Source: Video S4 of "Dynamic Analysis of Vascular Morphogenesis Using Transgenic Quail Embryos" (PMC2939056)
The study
The authors made transgenic quail, Tg(tie1:H2B-eYFP), whose endothelial cell nuclei fluoresce, and filmed whole embryos in culture to follow endothelial cells as early blood vessels form.

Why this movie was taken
It is the basic cell-tracking data set. Bright spots are H2B-eYFP nuclei, imaged from the ventral side by wide-field epifluorescence at trunk level (posterior to somite 7), stages HH9 to 11. Coloured spots and lines are Imaris tracks, checked by hand, on one side only (the paper says the embryo's left). The caption says colour gives the somite stage when a cell arose: 7 cyan, 8 magenta, 9 green, 10 yellow, 11 orange. However, cyan and magenta are both present in the first frame, so here they may instead mark embryonic and extra-embryonic origin groups, as in a related figure; this is unsure. The text gives 10 min per frame; the printed clock advances about 1 s per frame and is not real time. The tracked region is 500 × 1300 µm; grid spacing is not stated.

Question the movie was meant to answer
Where do individual endothelial cells go over this period, and do cells in different positions or groups move alike?

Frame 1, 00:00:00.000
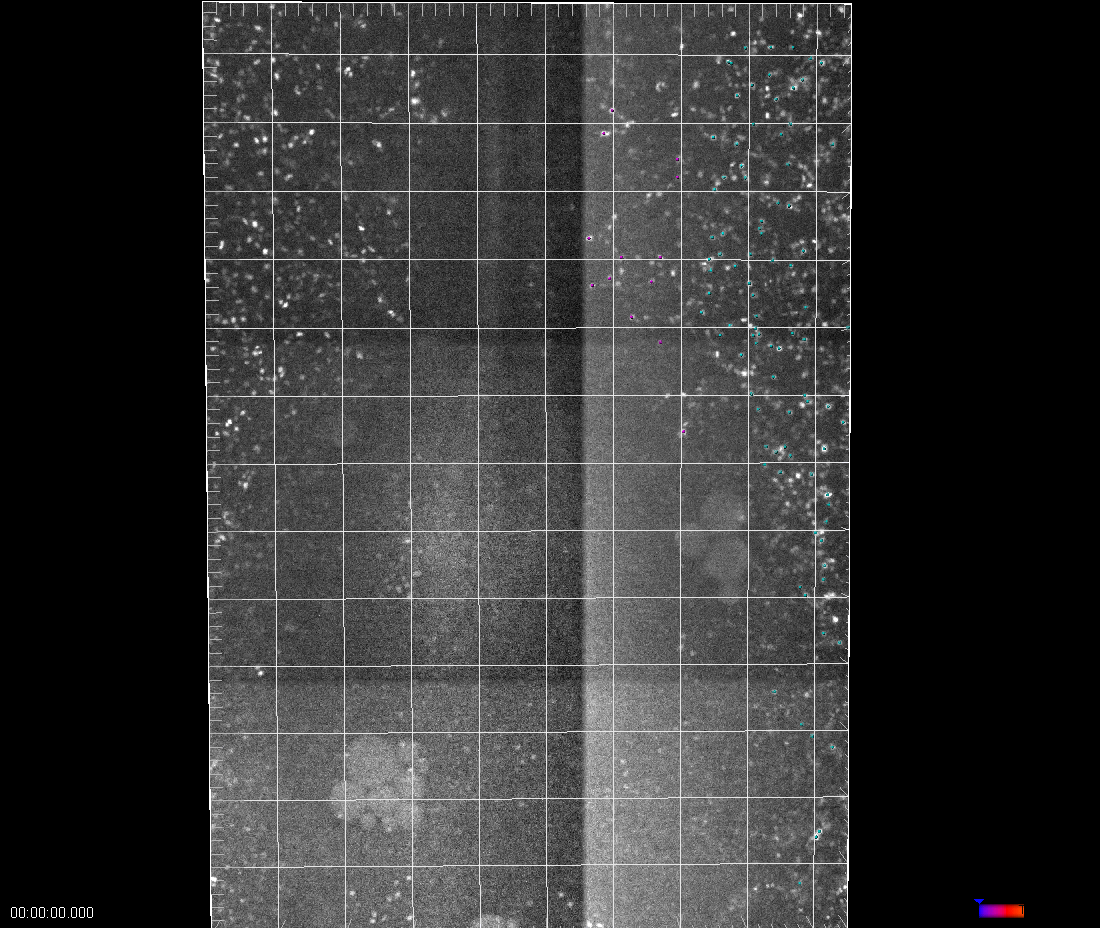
In this quail trunk, the first blood vessels are assembling by vasculogenesis. Mesodermal cells become angioblasts, switch on tie1 and gather into a network that, from other work, includes the paired dorsal aortae beside the midline and a lateral plexus continuous with the yolk-sac vessels. H2B-eYFP marks only the nuclei of cells already expressing tie1, so cords, lumens and uncommitted precursors stay invisible, and a new spot could mean differentiation, division or arrival. VEGF signalling and extracellular matrix normally guide these cells, while the tissue beneath them also moves, so a track combines active migration with tissue displacement.

At the start, the endothelial population is dense laterally on both flanks, sparse near the midline and thinner toward the presumed posterior end, as expected if vessels mature from head to tail. On the tracked side, a few medial cells form one track group, perhaps including aortic precursors, and many lateral cells form the other; the spacing fits an embryonic versus extra-embryonic split, but doesn't prove it. Opposite, some nuclei line the inner border of the population, possibly an early aortic edge. The stepped background comes from image tiling, not tie1 expression. Tracking will test whether medial and lateral cells move alike; no motion can be judged yet.

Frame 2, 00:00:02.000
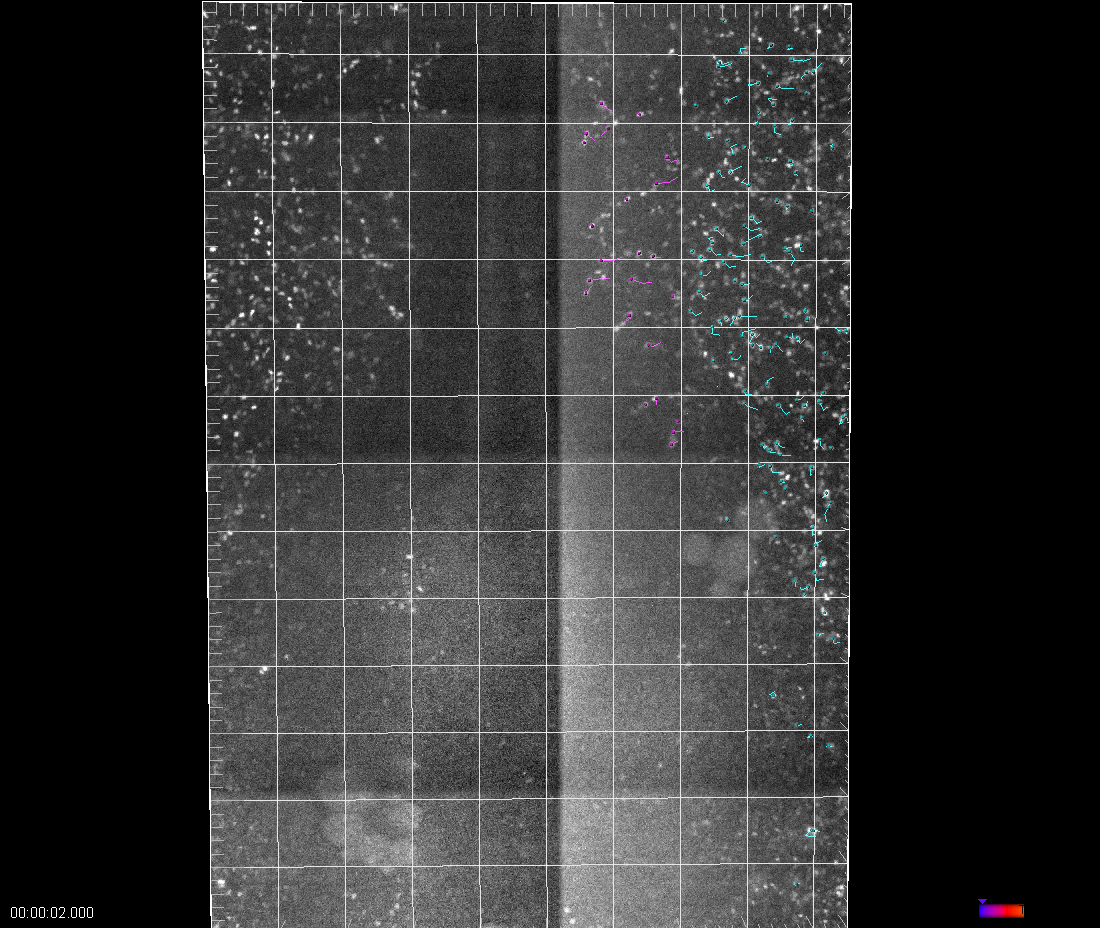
Over roughly 20 minutes, the tracked endothelial cells have begun moving, mostly toward the midline. The medial group makes some of the longest inward tracks, and many anterior lateral cells also drift inward, though their paths vary more and some are short or bent. More posterior lateral cells barely move, so position along the trunk seems to matter as well. Some inner nuclei on the untracked flank shift slightly toward the midline too. Opposite flanks converging would not come from a simple sideways drift of the whole embryo, although imperfect image alignment could still bias the tracks.

Probably, migrating angioblasts and medially moving tissue both contribute, but nuclei alone cannot separate them. Newly tracked cells join both groups, which favours colours marking position or origin over birth stage. Near the posterior midline on the untracked side, a small nuclear cluster that was already present slides tailward as a group, by roughly 25 µm, while the flank beside it does not. The axial tissue probably carries it: in chick, the regressing node moves tailward along the midline (PMC13192143). Nothing here shows that these nuclei are endothelial.

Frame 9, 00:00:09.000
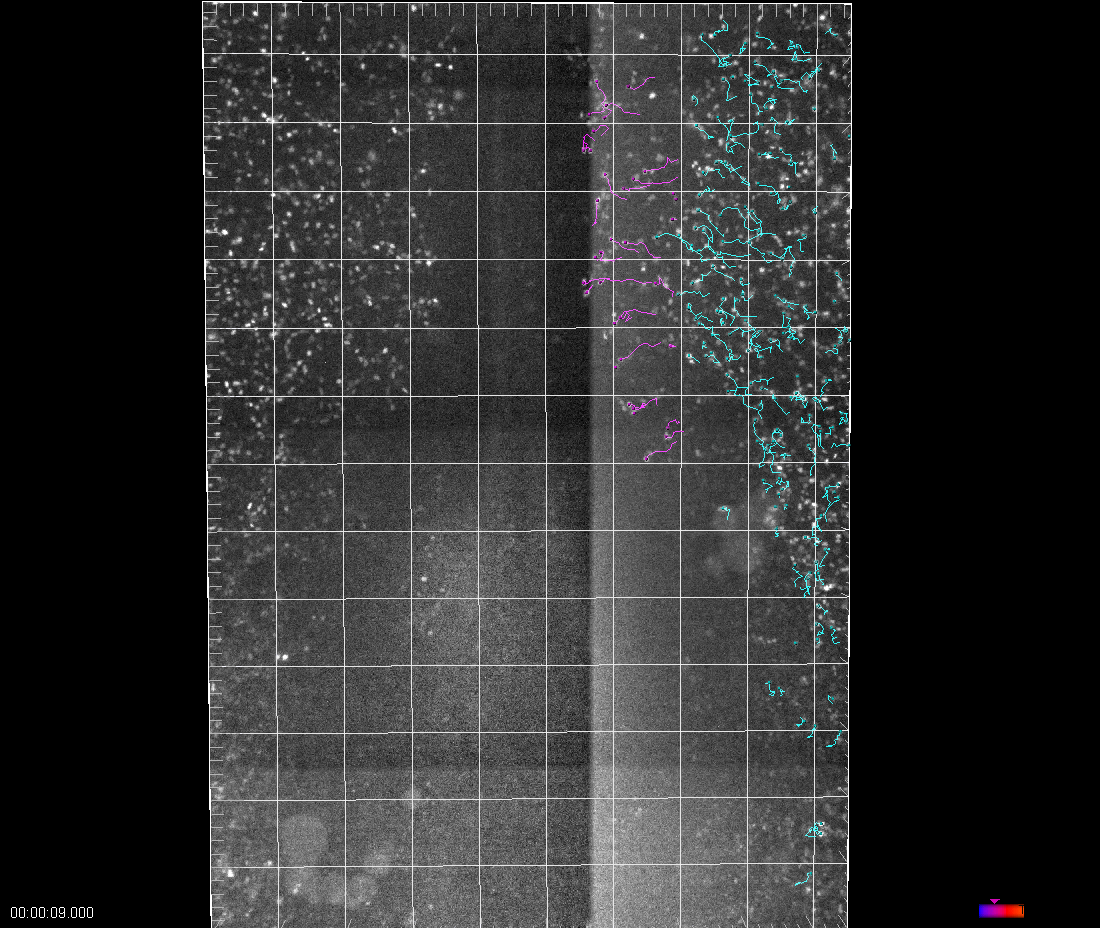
Over about 70 more minutes, the two groups diverge in behaviour. Medial endothelial cells travel fairly directly inward, then seem to stop at a shared line beside the midline: cells already there advance little, some turning along the body axis, while others catch up. This suggests assembly of a dorsal aortic cord, perhaps halted by repulsive midline signals; in mouse, endothelial precursors also arrest on either side of the midline, which is attributed to cues from the notochord (PMC7986287).

Lateral cells mostly wander, doubling back and turning as expected for motility within a plexus. A few anterior ones make long inward runs, but most stay lateral to the medial group. Such differences between neighbours argue for active motility on top of tissue movement. That movement is clear on the untracked flank, which shifts inward as a whole sheet, by roughly 30 µm, far more than the tracked lateral cells do. Convergence plus some sideways drift of the embryo or alignment would explain the inequality.

Both flanks also drift slightly headward while the small midline cluster dims but keeps sliding tailward as a group. This opposite motion resembles chick axis elongation, where the node regresses as the cranial end moves the other way and the midline narrows (PMC13192143), although a headward alignment drift could add to the flank motion.

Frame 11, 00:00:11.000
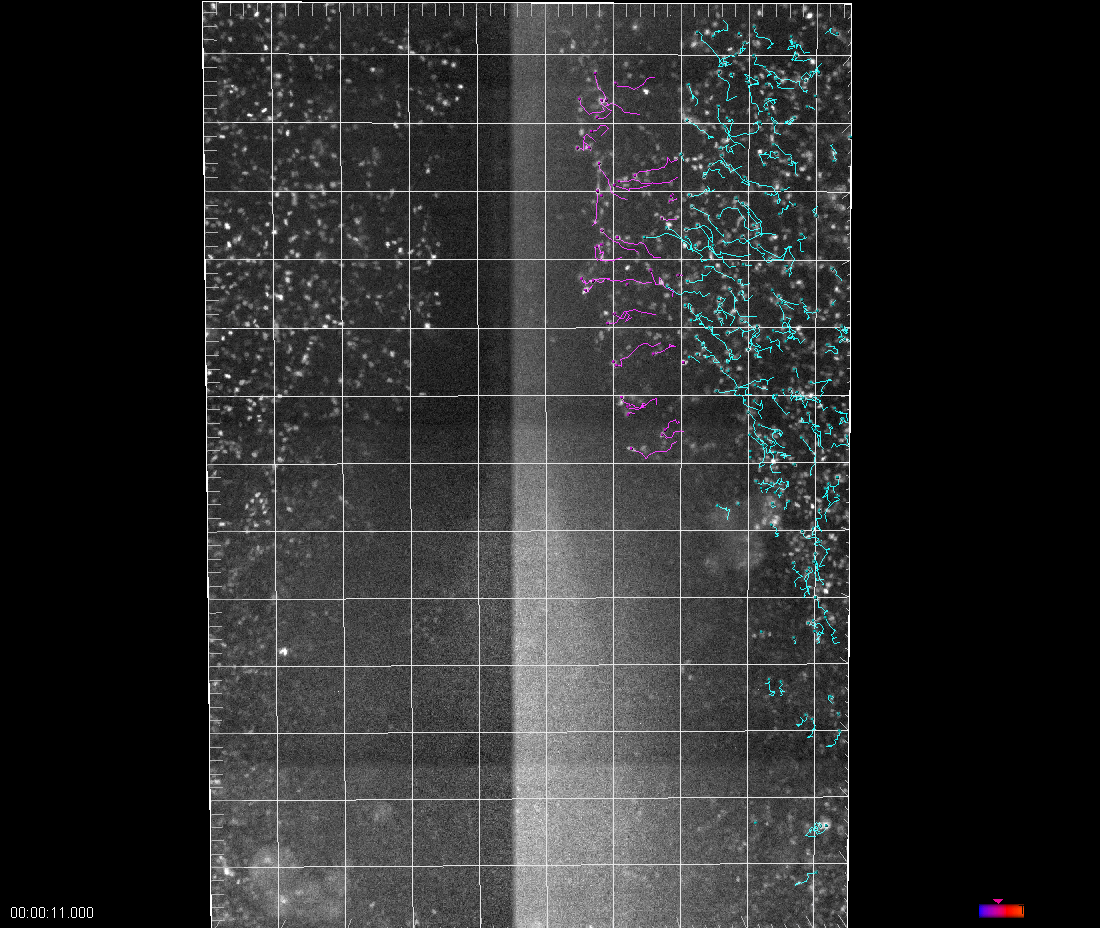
The aortic line is still filling rather than moving far. Over about 20 minutes, medial endothelial cells continue inward at about their earlier pace, whereas the innermost ones gain only a few micrometres. Some of these creep headward, but lateral cells and the untracked flank shift headward by about as much, so this probably reflects tissue or alignment movement more than crawling along a cord. One posterior medial cell still moves well inward, now bending slightly headward, so the posterior part of the line is probably less settled. On the untracked flank, the inner nuclei nearly hold their border, leaving a cell-poor strip between the two sides. Matching borders fit a midline barrier, though adhesion between cells forming a cord could also hold them.

Most lateral cells keep shuffling, but two long-running anterior ones push further into the medial band. The groups therefore overlap at their edge, and starting position does not strictly fix destination.

The posterior midline nuclei are dimmer but keep their arrangement and slide a little further tailward, so the opposite movement of axis and flanks continues. The image seam shifted far without matching nuclear movement, so it does not represent tissue convergence.

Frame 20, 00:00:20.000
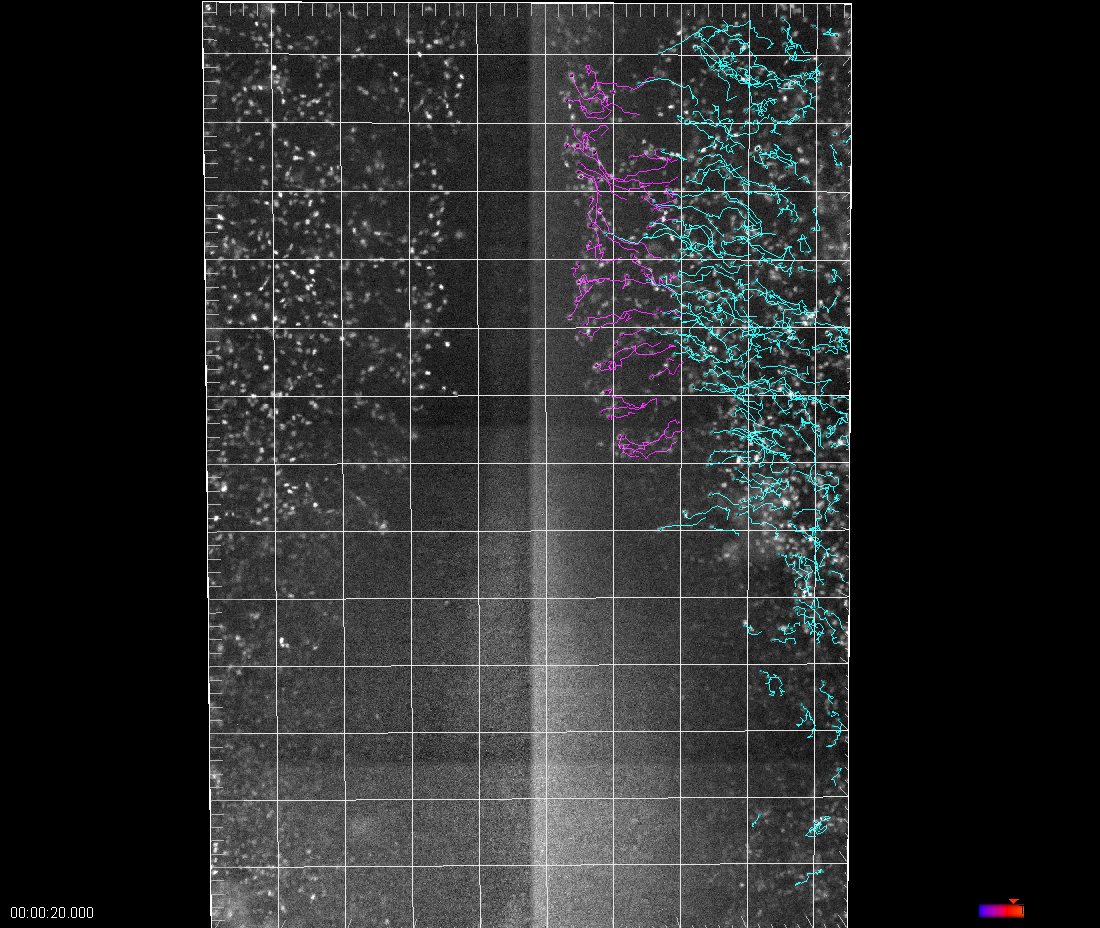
The inward movement has now spread tailward. Over about 90 minutes, lateral endothelial cells in the middle and more posterior trunk, which mostly shuffled before, lay down many roughly parallel tracks toward the midline, and one leading posterior cell advances steadily into sparsely labelled territory. The most posterior lateral cells still make short, often axial tracks. This fits a head-to-tail sequence of aortic assembly, probably following maturation of neighbouring somites; in zebrafish, somite maturation paces a similar head-to-tail wave of angioblast migration (PMC8863375). The untracked flank, too, moves inward most in the middle trunk and little at the front, so a shared cue or tissue convergence is likely, but the differing reach of neighbours still points to active motility.

The innermost cells of the aortic line also move closer to the midline, by roughly 15 µm, so it is not fixed in place, and posterior medial cells close much of their lag. Inner nuclei on the untracked flank extend their border tailward, yet a cell-poor midline remains. One lateral cell has reached the medial line, strengthening the case that lateral cells can contribute to the aortic region.

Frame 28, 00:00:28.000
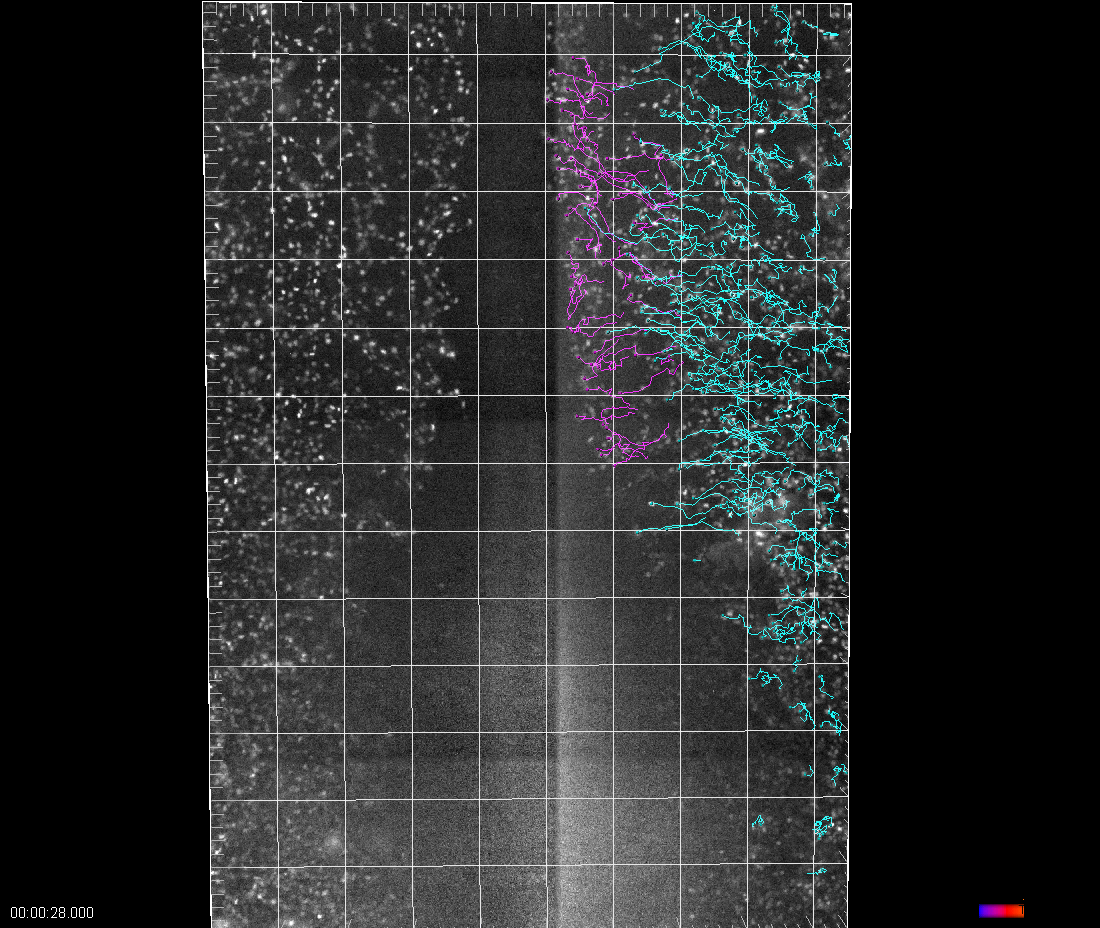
The forming aortic region is shifting toward the midline as a unit. Over about 80 minutes, the innermost medial endothelial cells, which barely moved at first, step inward together along most of the trunk, while the untracked flank's inner nuclei edge the opposite way, so the cell-poor strip narrows. My early idea that these cells stop at a fixed barrier now looks weak. Coordinated displacement probably includes convergence of the underlying tissue; in other avian work, the paired aortae later meet and fuse.

Lateral cells follow, and their front now overlaps the medial group's outer territory along the mid-trunk. The leading posterior cells gain ground but slow, perhaps as they near the level of the line. Farther tailward, one lateral cell now heads inward while those behind it still wander, extending the head-to-tail sequence. Faint nuclei also appear in sparse tissue just behind the front, possibly angioblasts newly expressing tie1, though focus could explain them. The oldest track segments are disappearing, so shorter trails don't mean reduced motility.

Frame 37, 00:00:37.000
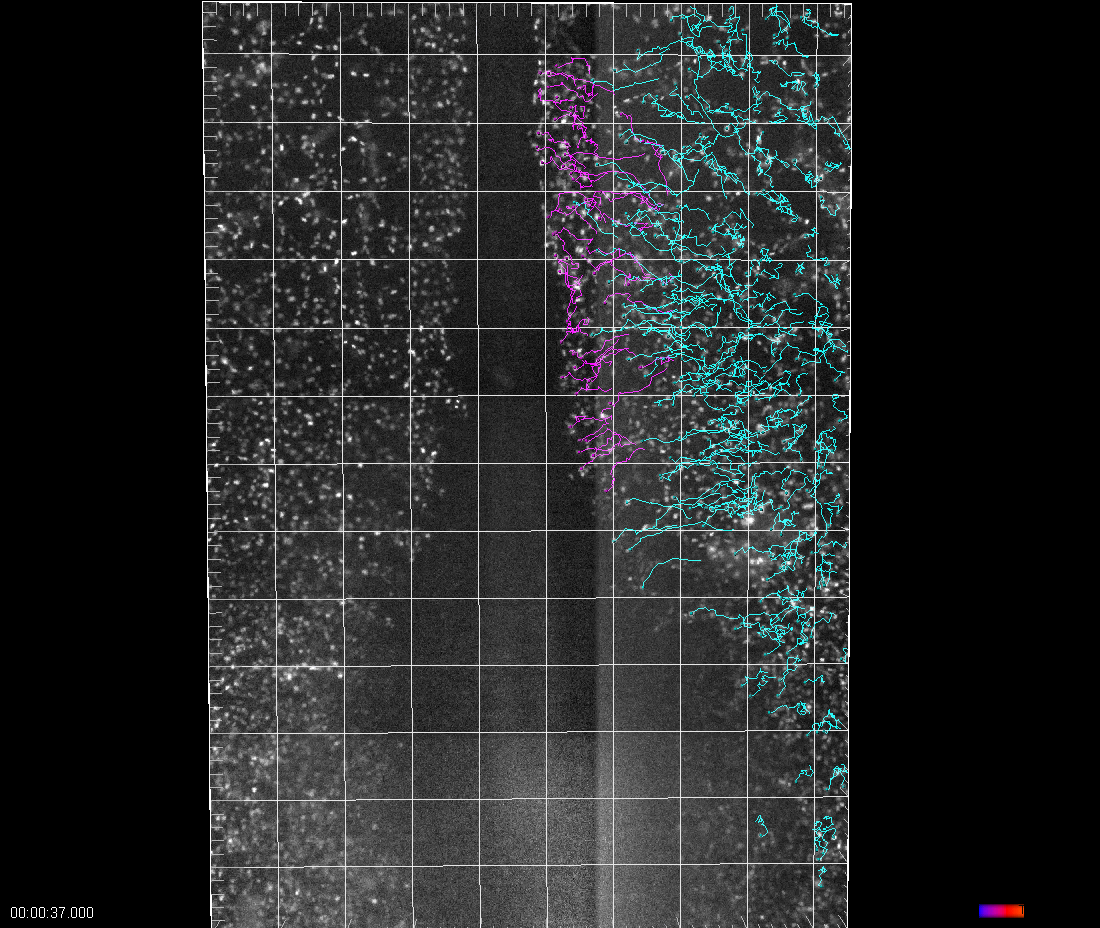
The aortic line is drawing in along its whole length while its rear end fills fastest. Over about 90 minutes, the tracked border steps roughly 20 µm toward the midline anteriorly, about as far as in the previous interval, and farther in the posterior trunk, so the line beside the midline straightens. On the untracked flank, the inner border barely moves anteriorly but advances posteriorly. The midline strip is therefore closing from one side at the front and from both sides behind, which weakens my picture of a single unit shifting. A head-to-tail wave of migration and local tissue convergence fits the posterior part; the anterior inequality could partly be sideways movement of the embryo. The medial band looks crisper partly because its background darkened.

The rear of the untracked flank also shifts tailward, by roughly 20 µm, while its front does not, and the tracked rear moves tailward too. Such a gradient suggests that the trunk itself is lengthening.

Mid-trunk lateral cells keep infiltrating the medial band, while the leading posterior cells continue inward slowly. Behind them, one isolated cell runs inward, then bends tailward through sparse tissue. Following it across positions makes at least this nucleus a real, motile cell, not a focus artefact. It may be a scout extending the aortic line, but its fate is unknown. The rearmost lateral cells still mostly wander.

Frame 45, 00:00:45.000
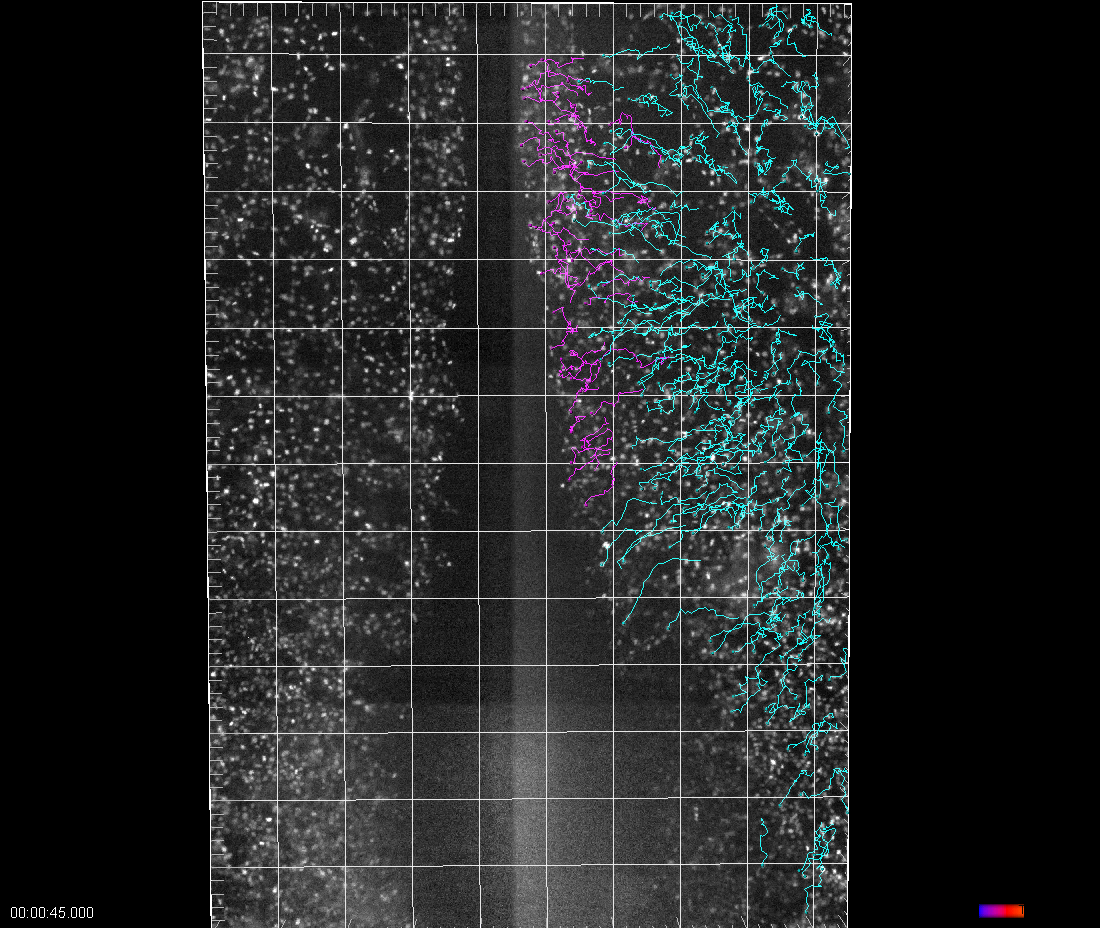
The posterior vascular front is now extending tailward as well as inward. Over about 80 minutes, the leading lateral endothelial cells, the rear medial cells and even many rearmost lateral cells, which previously wandered, bend tailward along similar diagonals. The untracked flank does the same: its tailward shift grows steadily along the trunk, from almost nothing at the front to roughly 35 µm at the rear. A whole-frame alignment drift would move every level equally, so this gradient points to stretching of the elongating trunk, though active migration could add to it.

The isolated runner I called a scout is no longer alone: faint nuclei collect around and behind it, some beyond any tracked cell. Their persistence favours real recruitment, by arrival or new tie1 expression, so it looks like the early edge of a broader front.

Farther forward, medial cells again edge toward the midline while the opposite border barely moves, narrowing the strip unequally. The anterior aortic region is therefore still remodelling while the rear extends, although some of this one-sided shift could be displacement of the embryo: the foremost nuclei on the untracked flank drift slightly away from the midline.

